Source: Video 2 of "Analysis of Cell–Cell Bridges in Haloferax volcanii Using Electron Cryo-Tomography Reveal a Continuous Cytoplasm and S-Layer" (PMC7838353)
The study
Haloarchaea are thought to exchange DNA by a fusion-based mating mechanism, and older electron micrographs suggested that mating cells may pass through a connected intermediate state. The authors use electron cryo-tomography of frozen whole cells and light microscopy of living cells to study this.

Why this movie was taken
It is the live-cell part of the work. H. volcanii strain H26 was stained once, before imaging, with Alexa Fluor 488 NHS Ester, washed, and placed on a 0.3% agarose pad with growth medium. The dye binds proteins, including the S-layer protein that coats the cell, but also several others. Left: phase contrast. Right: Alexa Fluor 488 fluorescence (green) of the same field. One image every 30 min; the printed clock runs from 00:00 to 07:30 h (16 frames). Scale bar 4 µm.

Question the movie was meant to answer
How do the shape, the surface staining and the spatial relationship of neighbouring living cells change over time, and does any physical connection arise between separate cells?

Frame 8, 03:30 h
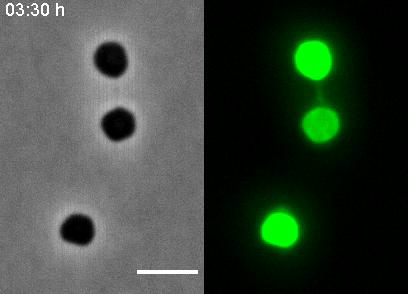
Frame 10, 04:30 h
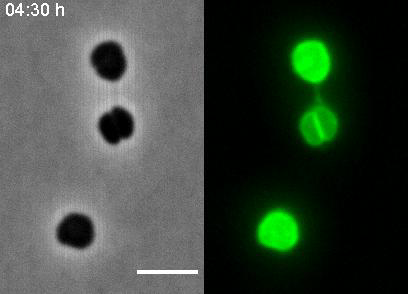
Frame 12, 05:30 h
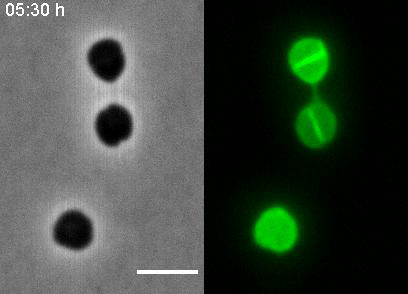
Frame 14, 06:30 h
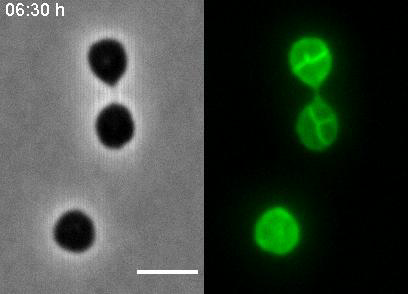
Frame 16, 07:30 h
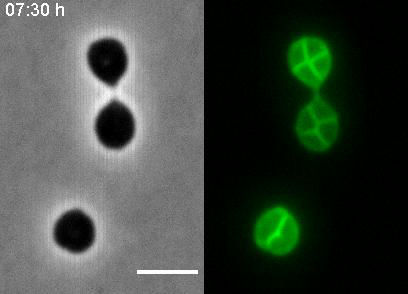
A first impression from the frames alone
Both linked cells extend phase-dark cones into the bridge at constant centre spacing. Frames: the upper cell tapers first, its tip is phase-dark by 06:30 h, and the middle cell follows by 07:30 h; the gap falls from about 1.8 to 1 µm with little change in centre spacing. The unlinked lower cell makes no cone. Inference: cell body is being pushed or drawn into the bridge from both sides, so the bridge may widen from its feet inward as a slow route to fusion. A bridge under tension with cells held by the pad would give the same shape. The order (upper cell first) also suggests that the two ends are not equivalent.

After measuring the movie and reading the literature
Bridged archaeal cells grow cones without moving closer
In the one pair of archaeal cells filmed making a bridge, each cell extends a pointed end into the bridge while the cell centres do not come closer, so the bridge shortens without the cells being drawn together as the paper suggests.

In this movie two Haloferax volcanii cells are joined by a fluorescent thread first clear at 03:00 h; a third stays alone. Causes cannot be tested here: there is one pair, no cutting and no cytoplasmic marker. What can be seen is that 2 of 2 linked cells, and 0 of 1 unlinked cell, form a pointed end on the thread. The phase gap falls from 1.81 µm at 04:30 to 1.15 µm at 07:30. The upper tip's curvature reaches 3.8 times that of a circle by 06:30 and the middle tip's 3.35 by 07:30; the lone cell never exceeds 2.17. Fluorescence shows tapers too.

The useful part concerns spacing. Centroids are 4.22 µm apart at 02:30 and 4.33 at 07:30. Because a cone shifts a centroid towards the partner, I also fitted circles to the rear outlines: those centres separate from 4.22 to 4.65 µm. An artificial approach of 0.197 µm was recovered as 0.195. The paper says the bridge shortens by a contraction bringing the cells into close proximity. In its only live example they do not come closer.

Several measurements limit the story. Growth explains about 60% of the closure if each cell is treated as an equal-area circle, but almost none with rear circles, so I claim no growth share. An ellipse test does not separate the middle cone from ordinary irregularity, and that cell's early corner is its division furrow. 'Upper cell first' holds in phase, but fluorescence shows the middle cell's foot first and the upper cell is saturated early. Unequal ends are therefore not established. Apparent bridge width shows no trend at the optical limit, although its integrated signal rises; widening is unproven, and no fusion is seen.

My preferred account is inference: growing cells largely held by the pad, with tension at the tube mouths drawing the feet into cones that take up the bridge. Funnel-shaped feet exist in the paper's cryo-EM. A contractile bridge deforming only its ends, or directed growth into the bridge, could look the same. Cutting the bridge and marking each cytoplasm would separate these.

The paper reports shortening, thickening and possible fusion, and Figure 5 displays the cones unmentioned. All five figures and both supplementary figures were opened; none plots spacing or cones. Eight searches found no other record. This is a modest correction from one pair, not a fusion mechanism.

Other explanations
1. Contraction that brings the cells closer (the paper's reading). Approach is contradicted in 1 of 1 pair (control shift recovered), about 0.03. A contractile bridge that deforms only its ends, because the pad or growth resists, is not excluded: about 0.2.
2. Directed growth into the bridge as a slow step to fusion (first reader). For: cones at both feet, more mid-bridge label, rear-circle accounting. Against: no measured widening, movie ends before fusion. About 0.2.
3. Phase-halo artefact. Against: tapers also in fluorescence and over three thresholds; a bright halo should shave facing edges. About 0.03.
4. Septal lobes of the division defect. For: the middle cell's corner at 04:00-05:00 is its furrow. Against: late tips lie on the bridge; the lower cell has a septum but no cone. About 0.07.
5. Old division thread hidden by glare rather than a new bridge: frames 1-6 show a 4.5-12 level ridge near saturated cells, 19 at 03:00. Not excluded; it concerns origin, not the cones.

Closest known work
Nearest: PMC7838353 (source, opened), the same pair: shortening, thickening and proposed fusion are reported there. Left as new: the spacing measurement, which contradicts the stated approach, and the naming of cones at both feet.
PMC10117752 (review, passages opened): reuses these images; passages found say nothing on cones or kinematics.
PMC4180959 (passages opened): biofilm constrictions like beads on a string read as possible bridges; no bridge-foot dynamics in the passages.
PMC7749143 (passages opened): bridge then fusion as a model, CetZ suggested; expression data.
PMC12814878 (passages opened): mating genetics.
PMC5496957 (no match for the terms) and PMC8187382 (no bridge passage).
Eight searches showed no second live record of an archaeal bridge shortening, judged by title and opening.

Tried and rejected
Ellipse-residual protrusion: does not separate the middle cone from ordinary irregularity. Equal-area growth share (about 60%): not robust, since rear-circle arithmetic gives almost none, so no share is claimed. Absolute fluorescence contours: merge into the bridge or break up as the middle cell dims. Bridge width: resolution-limited. First scale corrected. Bridge onset before 03:00: undecidable through saturation and glare. Video 1: no time course.

